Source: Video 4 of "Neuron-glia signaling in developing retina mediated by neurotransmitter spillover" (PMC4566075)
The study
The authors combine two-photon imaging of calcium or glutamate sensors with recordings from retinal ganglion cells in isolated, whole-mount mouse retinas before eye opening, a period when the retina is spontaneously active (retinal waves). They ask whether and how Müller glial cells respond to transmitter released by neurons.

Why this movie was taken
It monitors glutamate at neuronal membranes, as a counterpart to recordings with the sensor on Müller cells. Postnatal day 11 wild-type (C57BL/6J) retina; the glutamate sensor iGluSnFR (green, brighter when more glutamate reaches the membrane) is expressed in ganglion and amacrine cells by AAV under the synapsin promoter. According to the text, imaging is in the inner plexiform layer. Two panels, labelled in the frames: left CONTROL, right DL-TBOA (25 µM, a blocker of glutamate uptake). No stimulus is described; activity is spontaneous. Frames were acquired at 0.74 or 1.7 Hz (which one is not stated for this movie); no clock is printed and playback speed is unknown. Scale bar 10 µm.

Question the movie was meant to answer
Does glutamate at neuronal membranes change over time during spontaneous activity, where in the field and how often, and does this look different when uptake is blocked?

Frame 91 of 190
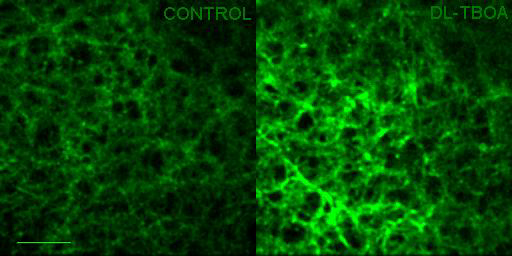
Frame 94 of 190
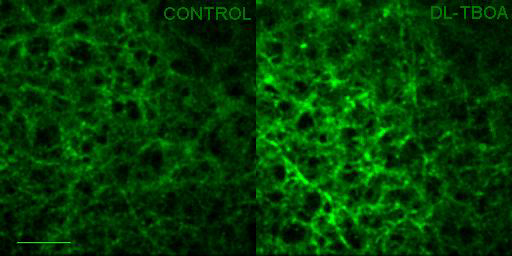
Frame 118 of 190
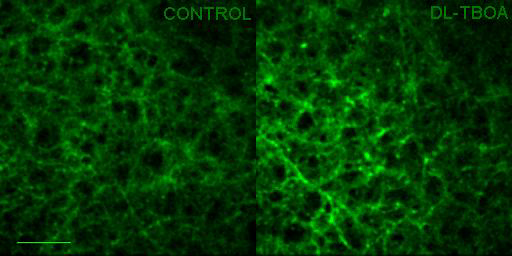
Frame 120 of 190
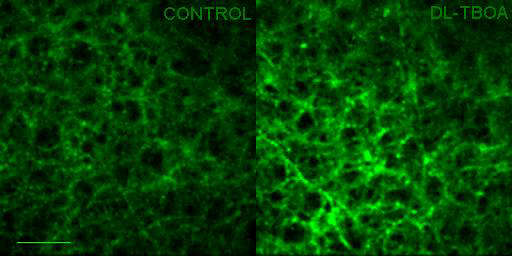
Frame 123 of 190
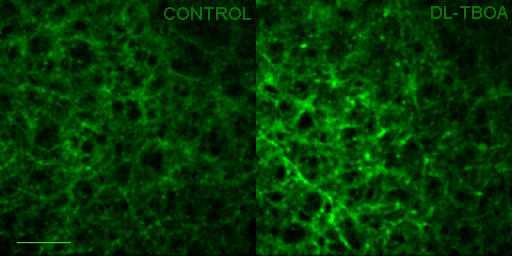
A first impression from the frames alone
Successive bursts light complementary territories about 20 µm across. Seen: at 96-99 a focus near the branched end of the long dendrite widens to about 20 µm. About six frames later the surround brightens while the central neuropil along the long dendrite is largely spared, and this area brightens modestly as the surround falls. Dendrites and dark profiles stay in place. Inference: recently active terminals may be depleted or inhibited, so the next burst uses the rest, giving a refractory mosaic much finer than a wave front. A history-dependent response within one field differs from a wave simply sweeping through.

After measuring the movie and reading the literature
Local glutamate patch real, refractory mosaic not supported
In one retina with glutamate uptake blocked, a patch of neuropil about 16 µm wide was skipped by one burst and then lit up by itself, but across 16 events a place that had just been strongly active was no less likely to respond next time, and many of the straight-edged bands in the movie come from the slow line-by-line scan.

Before eye opening, bipolar cells release glutamate in waves through the inner plexiform layer. With uptake blocked, the reader saw a patch light at 96-99, a burst around it at 104-105, then the centre alone, and proposed that just-used terminals are refractory.

Half of this sequence is real. At 104 the left-centre is skipped while neuropil in the same scan rows responds strongly (0.12 left, 0.98 right), and at 106-110 a patch 16 µm wide there lights nearly alone. Tissue stays within 0.2 pixels. The other half fails: the area bright at 98 responded again at 105 as strongly as its surround (1.15 v 1.08), and the late patch is mostly elsewhere (18 of 90 tiles shared).

The claim needs a strong response to predict a weak next one. Over 16 events it does not: adjacent correlation -0.009, non-adjacent -0.063, p=0.74, unchanged with row means removed. Two successive pairs, 105/108 and 108/116, are negative (-0.42, -0.26), but both involve the same patch event. The patch responds less than its surroundings in 13 of 16 events, also after a long quieter interval, so being skipped at 105 is its habit and not a sign of recent use. Of eight events that largely skipped it, three were followed by patch activity within ten frames and five were not.

Scan timing complicates the maps. Lower rows switched on one frame before upper rows in 10 of 14 TBOA events and 2 of 3 control events, and three frames was the commonest duration. A brief wave scanned at 2-4 ms per line and shown as a three-frame average would do this; simulated waves did. The averaging is inferred. This explains horizontal bands such as 90-93. It does not explain the skip at 104, and burst 98 does not show the order clearly (0.60).

Patch-selective activity occurs in 13 frames between 10 and 110 and never after 110. The patch is bright at rest and focus moved early in the movie, so recurrence at one fixed site is only a lead. Which cells release there is untested.

The source paper shows varying ROI participation in Figure 4A without maps. The nearest mechanism I opened, activity-dependent refractoriness, concerns larger amacrine-driven waves. I commit to uneven recruitment and local release, independent of recent history, with scan-cut edges, at 75%, for this one field.

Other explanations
A. Refractory or depleted terminals. FOR: 105/108 and 108/116 negative; real skip at 104 followed by the patch. AGAINST: no effect over 16 events; 98 area responded at 105; 39-50% of tiles exceed 0.8 in both members of four pairs 3-7 frames apart; the patch is weak in 13 of 16 events whatever preceded. About 10%. Needed tests that cannot be run: bipolar-terminal calcium with glutamate imaging, GABA/glycine blockers, raw frames. A weak effect is not excluded with 16 events.
B. Raster scan plus 3-frame average makes the whole pattern. FOR: 10 of 14 TBOA and 2 of 3 control events, fits with width 3 (residual 1.7%) better than 4 or 5 (10%, 20%). AGAINST: same-row left/right difference at 104; 98 not clearly ordered; patch lasts five frames; width 2 fits slightly better (1.1%). It makes the top/bottom banding only. About 5% as the full explanation.
C. ON and OFF or other bipolar types recruited in turn. FOR: stage III waves drive ON and OFF cells in sequence. AGAINST: TBOA is reported to synchronize them; one plane, no cell label. Untested, about 5%.
D. Drift, focus, saturation. AGAINST: checks for frames 85-125. Under 3%. Focus does change over frames 1-75 (correlation 0.49 to 0.87).
E. Residual glutamate or sensor occupancy hiding a second response: not separable, about 3%.

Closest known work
Nearest opened: PMC4566075 (source, passages and figures). Same data; reports that ROI participation varies by event. Left over: the map of a 16 µm patch skipped by one burst and active alone afterwards.
PMC2098868 (opened in passages): model in which refractory period grows with recent excitation, so wave patches tile the retina. Closest to the reader's mechanism; it is about amacrine-driven, much larger waves, and no such dependence is found here.
PMC4861735 (opened in passages): glutamatergic waves, TBOA synchronizes ON and OFF input; no lateral mosaic in those passages.
PMC3812233 (opened in passages): bipolar spontaneous activity gated by inhibition; no fine territories there.
PMC4256014, PMC5025778, PMC7255799: abstract openings only; refractory mosaic in cholinergic waves, bipolar terminals starting zebrafish waves, iGluSnFR waveforms.
No paper found with a 20 µm glutamate mosaic, within limited searches.

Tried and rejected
My first version called the alternation a scan artefact. The same-row comparison went against that for the skip at 104, and I narrowed it. Rejected: repeated frames, drift, saturation. History dependence: none over 16 events; un-deconvolved peaks in 8 focus-stable events gave adjacent -0.36, -0.33, -0.18, -0.27, 0.16, 0.24, -0.41 (mean about -0.16) against -0.13 non-adjacent. Single negative pairs 105/108 and 108/116 not taken as a rule. Noise autocorrelation as proof of averaging: suggestive only. Uniform-null clustering p: invalid. In the 98-area test the left-right brightness gradient is shared by most events, so it shows no suppression but not independence. Events were chosen by hand; tile p values are descriptive.

